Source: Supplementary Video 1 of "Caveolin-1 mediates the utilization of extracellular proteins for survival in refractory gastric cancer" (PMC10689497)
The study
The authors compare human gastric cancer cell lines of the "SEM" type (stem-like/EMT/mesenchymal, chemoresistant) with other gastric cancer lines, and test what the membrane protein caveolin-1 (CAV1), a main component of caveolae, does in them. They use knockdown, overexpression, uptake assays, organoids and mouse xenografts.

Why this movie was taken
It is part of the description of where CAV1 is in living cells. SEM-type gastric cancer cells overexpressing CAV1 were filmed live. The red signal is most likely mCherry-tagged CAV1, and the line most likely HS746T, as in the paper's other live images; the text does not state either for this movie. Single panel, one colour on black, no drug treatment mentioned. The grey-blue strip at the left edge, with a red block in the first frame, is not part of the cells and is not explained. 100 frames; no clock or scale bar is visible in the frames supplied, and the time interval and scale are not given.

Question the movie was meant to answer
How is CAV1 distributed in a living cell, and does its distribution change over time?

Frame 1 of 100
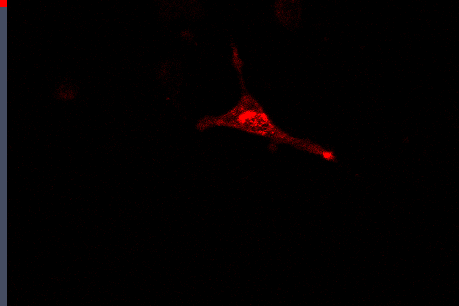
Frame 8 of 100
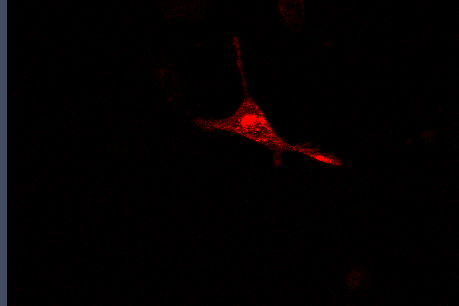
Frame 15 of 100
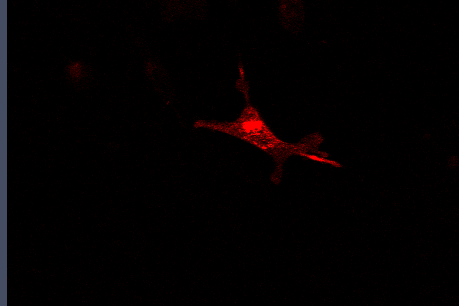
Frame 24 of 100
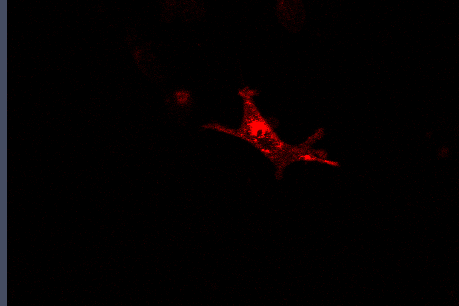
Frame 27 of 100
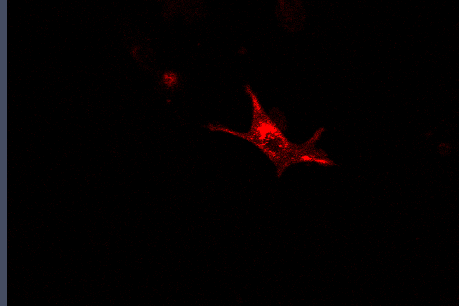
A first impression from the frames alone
The cell may overrun a nearly substrate-fixed CAV1 site and bring it next to the nucleus. Seen: the tip patch of frame 1 becomes a streak and then a compact spot (frames 24-36). The spot moves little relative to the field while the nucleus moves to it, and afterwards shifts with the nucleus at its edge. The notes cover the later stages. Over the whole sequence, a peripheral CAV1 pool becomes perinuclear mainly because the cell moves over it. Inference: besides transport by motors, body translocation could deliver surface or adhesion-linked CAV1 membrane close to the internal pool. Identity with the original patch is likely from continuity in sampled frames but not proven, because the streak breaks up.

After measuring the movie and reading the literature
Cell body catches up with a caveolin-rich tip
In one of three caveolin-rich arms followed in a single gastric cancer cell, the bright patch at the arm's end came to lie beside the nucleus partly by sliding inward but mostly because the cell body moved to it; the other two arms were simply pulled in.

The movie follows one cell overexpressing CAV1, so everything here rests on one cell and, for the main event, one of three CAV1-rich arms.

The right-hand arm starts with a very bright CAV1 patch near its tip. The patch becomes a streak and then a compact spot, which by frame 40 lies beside the nucleus. It can be followed in every frame from 1 to 61 with no step above 3.1 px, and no brighter peak replaces it. The streak does split, and its outer piece snaps inward between frames 27 and 28 and merges; the spot is continuous with the patch but not unchanged.

How does it get to the nucleus? Two tests went against the first reader. The site is not fixed early on: it slides 19 px inward in frames 1-20, and in frames 1-13 it moves more than the cell does. And after frame 40 spot and nucleus share a net upward shift, but their fluctuations are uncorrelated once the trend is removed, so attachment to the nuclear region is not shown. One central point held up. Over frames 1-40 cell movement supplies 62% of the approach measured by the nucleus and 68% by the cell body; in frames 20-40 it supplies about 80% by both, while the spot moves only 7 px. Drift is small.

The other two arms are a caution. Their bright tips are pulled in toward a nucleus that barely moves. So in this cell CAV1 from an arm reaches the body by retraction twice and by body advance once.

The likeliest account, inferred, is that a tail-like arm becomes the advancing side: CAV1-poor protrusions grow from it, its anchored streak lets go, and the body moves up to the old patch. Whether the spot is surface membrane, a ventral patch or already an endosome or lysosome is untested, as is any cause; there is no depth, surface or organelle marker.

The source paper describes this movie as internalization of membrane CAV1 at moving 'pods'. The text passages, Figs 3 and 4 and Supplementary Figs 3 and 4 contain no tracking. Nearness to the nucleus in this movie cannot by itself show internalization. Rear caveolae, sudden retraction and polarity reversal are already filmed in RPE1 cells, and CAV1 internalization on change of direction has been suggested. What is left is one measured event: a new single case of known behaviour.

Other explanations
1. Motor transport or endocytosis as the main mover: against, the cell covers 62-68% of the distance and about 80% in frames 20-40; for, the inward slide in frames 1-20 (19 px) could be transport or retrograde flow. About 0.15 as main mover. 
2. Replacement by a second spot: against, full-rate track and no brighter peak; the distal streak does add to it. About 0.05. 
3. Patch stays on the lower or side surface near the nucleus: for, no z information, and the detrended coupling test is null; against, its net 9.5 px shift in frames 40-57 resembles that of nucleus, body and pool, though dragged surface membrane would do the same. About 0.4, not excluded. 
4. Drift, focus or splicing: against, background dot, steady mean, no repeats. About 0.03. 
5. Spot already an endosome, lysosome or aggregate in the arm: for, the source finds CAV1-mCherry in lysosomes and dextran spots also lie in an HS746T process; against, the long thin streak shape. About 0.2. (3 and 5 concern what the spot is and can be true together with the geometric account.)

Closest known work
NEAREST: PMC11509677 (opened in passages): live RPE1 cells; caveolae at the rear, sudden rear retraction with caveolae accumulating, and complete front-rear reversals in which polarity is lost and re-forms. Same: CAV1/caveola-rich rear, reversal, abrupt retraction. Left as new: following one old patch to the nuclear edge and splitting the approach into cell and patch motion, in one event. 
PMC6863396 (opened in passages): mCherry-caveolin-1 at the retracting rear of A2780 cells; no significant internalization of labelled membrane in rapid retraction; some puncta appear to internalize when the feedback loop is broken, suggested to matter when cells change direction or arrest. Differs: 3D matrix, no such decomposition in the passages read. 
PMC4910015 (opened in passages): RFP-caveolin-1 at fast-retracting edges and the base of retraction fibres in mitotic HeLa cells; differs in cell stage. 
PMC5144149 (opened in passages): Cav1-GFP forms aggresomes, Cav1-mCherry largely does not; bears on the inner pool. 
PMC3323582 and PMC4505459 (search openings only): caveolin-1 in metastatic cell motility; caveolin retrieval of Rac1 from the rear and sides.

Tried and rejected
The first version's claim of coupling to the nucleus (r=0.97) was withdrawn to net co-displacement: the correlation vanishes on detrending and in steps. The lower-right tip as a fixed reference was rejected because it moved 8 px. Nuclear tracking before about frame 17 is poor, so the body centroid was used too. First trackers on the two retracting tips failed; the left one was fixed in a check, the upper-left tip needed a search for the brightest point, still unclear in frame 84. Intensity as CAV1 amount was rejected for saturation. Spot identity after about frame 62 is unreliable among other puncta. Drift, bleaching, repeats and replacement were tested and not found.

